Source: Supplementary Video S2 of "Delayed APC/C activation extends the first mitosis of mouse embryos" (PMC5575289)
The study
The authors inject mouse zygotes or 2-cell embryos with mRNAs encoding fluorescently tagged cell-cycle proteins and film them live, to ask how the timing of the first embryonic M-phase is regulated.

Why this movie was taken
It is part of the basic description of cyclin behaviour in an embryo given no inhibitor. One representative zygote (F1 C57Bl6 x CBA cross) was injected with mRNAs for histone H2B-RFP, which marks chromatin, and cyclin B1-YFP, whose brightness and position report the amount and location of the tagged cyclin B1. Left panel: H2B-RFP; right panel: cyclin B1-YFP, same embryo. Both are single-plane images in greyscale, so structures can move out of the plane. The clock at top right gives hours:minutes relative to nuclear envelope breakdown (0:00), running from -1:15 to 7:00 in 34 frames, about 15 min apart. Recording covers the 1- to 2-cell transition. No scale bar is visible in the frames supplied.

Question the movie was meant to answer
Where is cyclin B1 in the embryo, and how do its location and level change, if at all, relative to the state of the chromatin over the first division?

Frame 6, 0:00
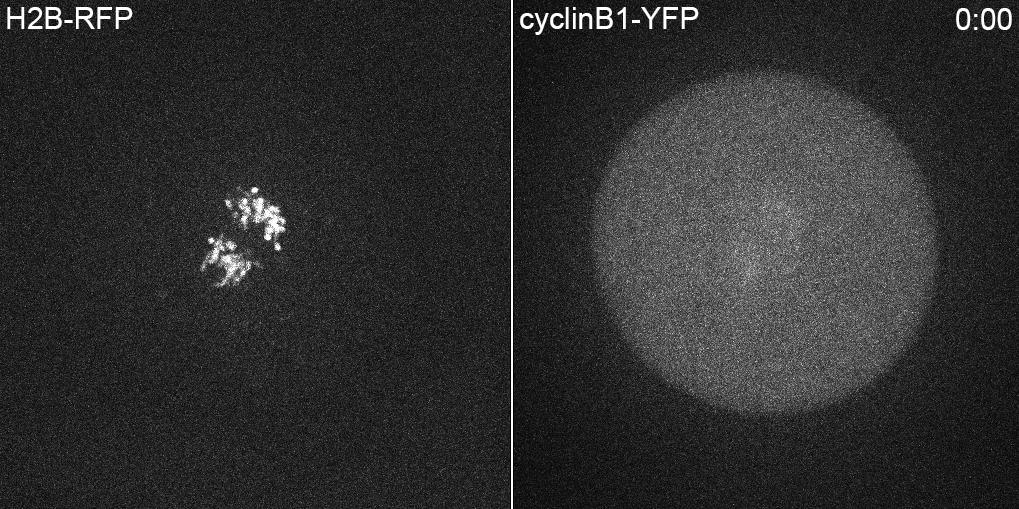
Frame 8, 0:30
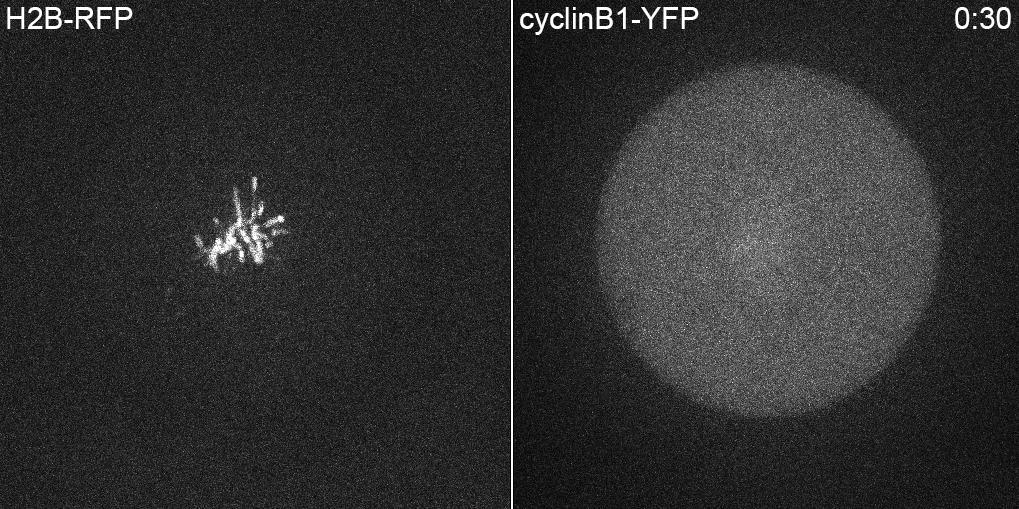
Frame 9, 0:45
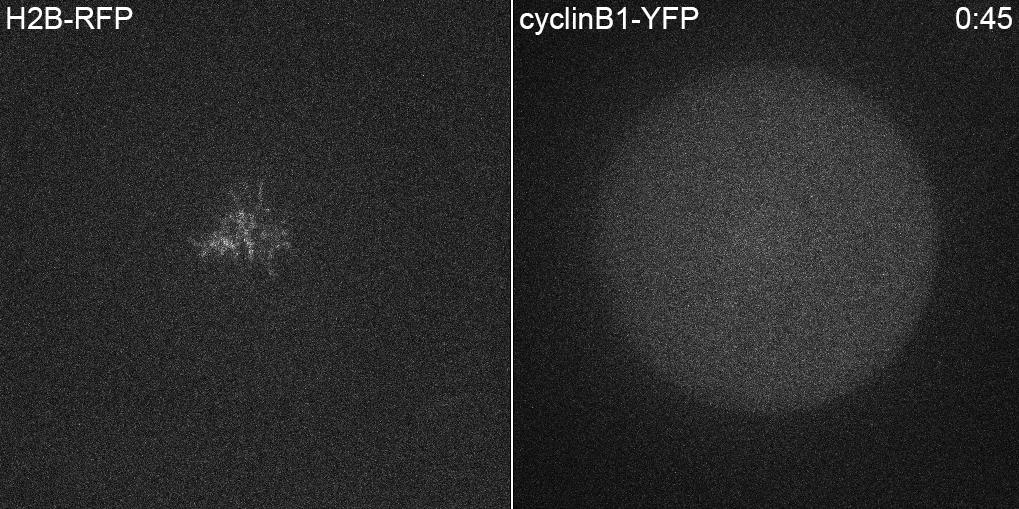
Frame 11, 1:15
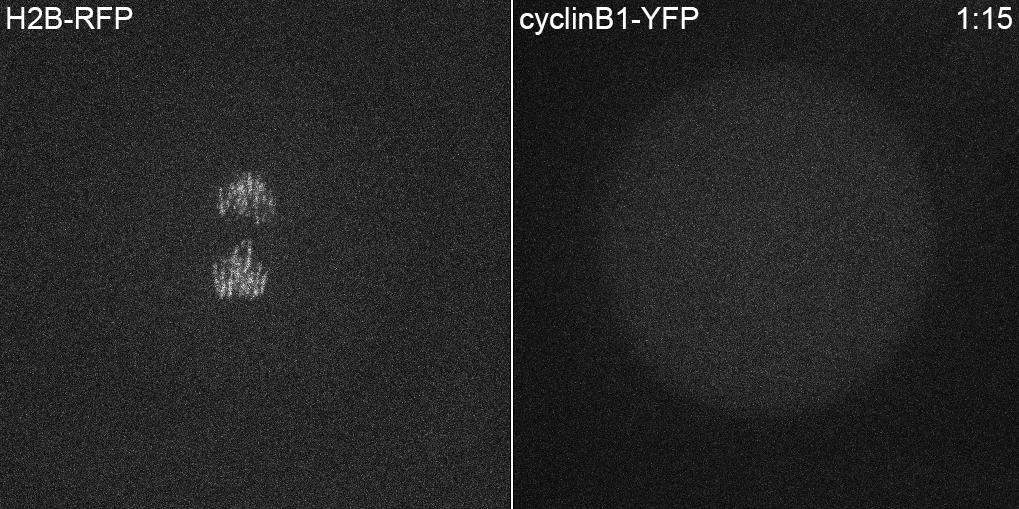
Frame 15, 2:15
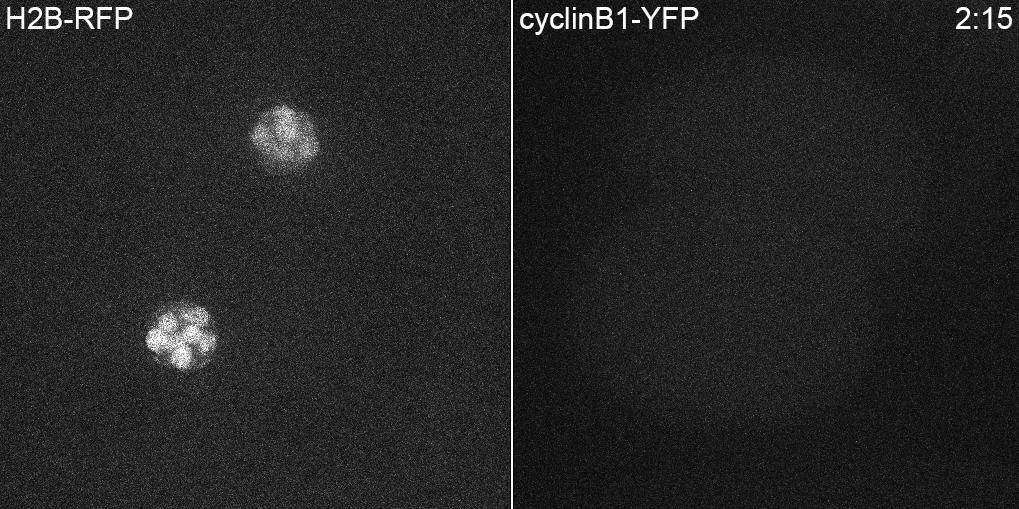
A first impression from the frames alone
Cyclin B1 falls partway, seems to pause, then collapses at chromosome separation. Seen: cyclin B1-YFP is high at 0:30 and about 40% lower at 0:45. It is about the same at 1:00, when H2B-RFP is bright and sharp again and the chromosomes still form one band, then roughly halves by 1:15 as the sets part. Known: APC/C destroys cyclin B1 before anaphase, normally under checkpoint control. Inference: the zygote may spend tens of minutes in metaphase with partly reduced CDK1 activity, through a slow or partly restrained APC/C or continuing translation from the injected mRNA. Alternatively, the dim 0:45 frame exaggerates the early loss, and the fall was smooth from 0:30 to 1:00. A real two-step fall would bear directly on how the length of the first M-phase is set.

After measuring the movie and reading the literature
Apparent cyclin pause traces to one defocused frame
In one filmed mouse zygote the cell-cycle protein cyclin B1 seems to stop falling for 15 minutes before the chromosomes separate, but the pause depends on a single out-of-focus frame and is probably not real.

Untested first: the other focal planes, a faster film and an inert reference protein are not supplied, and no second cyclin B1 movie exists. So the cause is inferred, for one zygote and one 15-minute interval.

Cyclin B1 must be destroyed before a cell can separate its chromosomes and leave mitosis. The first reader saw it drop, pause and drop again, which could mean a destruction machine held half-on in metaphase. The displayed numbers are correct: 67.9 at 0:30, 41.2 at 0:45, 41.2 at 1:00, 22.0 at 1:15.

The pause depends on one frame. At 0:45 the chromosome signal falls to a third and returns (451k, 151k, 413k), chromosome detail vanishes, and the cell edge blurs from 17 to 30 pixels. Red background does not fall, so a focus or plane shift fits better than a lamp drop.

Defocus also lowers the diffuse cyclin signal in this movie. In 14 of 15 interphase frames the cyclin and red residuals share sign (r=0.92, slope 0.37, 0.31-0.47). Applied to 0:45 this gives 56-65; a slope of only 0.26-0.29 would remove the pause. But the calibration dips are at most 0.11 log units and the dip at 0:45 is 0.96, so I trust direction, not the exact value.

A second measure partly goes against me. The glow outside the cell does not track focus in the calibration frames (slope 0.00, -0.13 to 0.16). It falls at every step, 16.75, 13.18, 11.38, 6.57, so there is no zero-change step, but loss is -21%, -14%, -42%: a mild slowing remains, and 0:45 lies slightly below, not above, the line between its neighbours. The two measures therefore disagree on size, and I lowered my confidence.

The paper's own data favour a continuous fall. It sums all slices; one zygote at 3-minute spacing shows no pause (Fig. 2b), nor does the mean of 55 embryos (Fig. 1d), although averaging can hide unsynchronised pauses. Gradual loss before anaphase is already reported: onset 48 minutes, anaphase 96 (Table 2). Cyclin A2 in Video S1 falls smoothly, but is a different protein.

Fig. 1b shows this embryo mirrored; its 1:30 anaphase panel looks like the movie's 1:15 frame, probably a label slip.

Staged cyclin B1 destruction is known in oocyte meiosis I (PMC6416240); nothing here establishes it in zygotes. I judge the flat step a single-frame artefact (about 83%), with a weak, unproven slowing left over.

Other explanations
1. Real pause or two-rate fall (partly restrained APC/C): about 10%. For: equal raw values; halo slowing of 1 interval in 1 zygote. Against: coincides with the one bad frame; absent from the 3-min trace of 1 zygote and from the mean of 55, though averages can hide unsynchronised pauses.
2. Continuing translation balancing degradation: about 3%. For: YFP re-accumulates after 2:15. Against: does not explain frame 9's blur. Untested: no cycloheximide control.
3. Exposure or lamp drop at 0:45: about 4%. Against: RFP background steady, texture and edges blur. It too would be an artefact.
4. Clock error or missing frame: not separately scored. Fig. 1b shows this embryo mirrored; its anaphase panel, labelled 1:30, appears by eye to be movie frame 11 (clock 1:15), while its 2:00 panel fits frame 14. Probably a label slip; it would alter timing, not focus.

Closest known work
Nearest: PMC5575289 (source, opened). Same system; gradual cyclin B1 loss from about 48 min to anaphase. What is left as new: nothing established, only an unproven slowing in one interval of one embryo.
PMC6416240 (opened, passages): mouse oocyte meiosis I destroys free cyclin B1 in late prometaphase before CDK1-bound cyclin B1 in metaphase. Similar in being staged; differs in meiosis, hours long, no zygotes.
PMC4197439 (opened, passages): cyclin B1 recognised differently in metaphase and anaphase. Differs: not embryos; no pause in passages read.
PMC5748970 (opened, passages): cyclin B1-null mouse embryos; no first-mitosis kinetics in passages read.
PMC6706241 (abstract only): B-type cyclin degradation continues in anaphase, fly and human cells.
Searches gave no report of a two-step fall in mouse zygotes.

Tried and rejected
Exposure drop (RFP background steady). Duplicated frame 9/10 (chromosome images differ). Sideways movement or size change (radius 170-173 px in frames 7-11). Fig. 1b as a different embryo (mirrored movie matches early panels and 2:00 by eye; the 6:00 panel could not be matched). S1 as a repeat (different cyclin). An assumption that defocus might inflate the halo: tested, no dependence within the small range available.

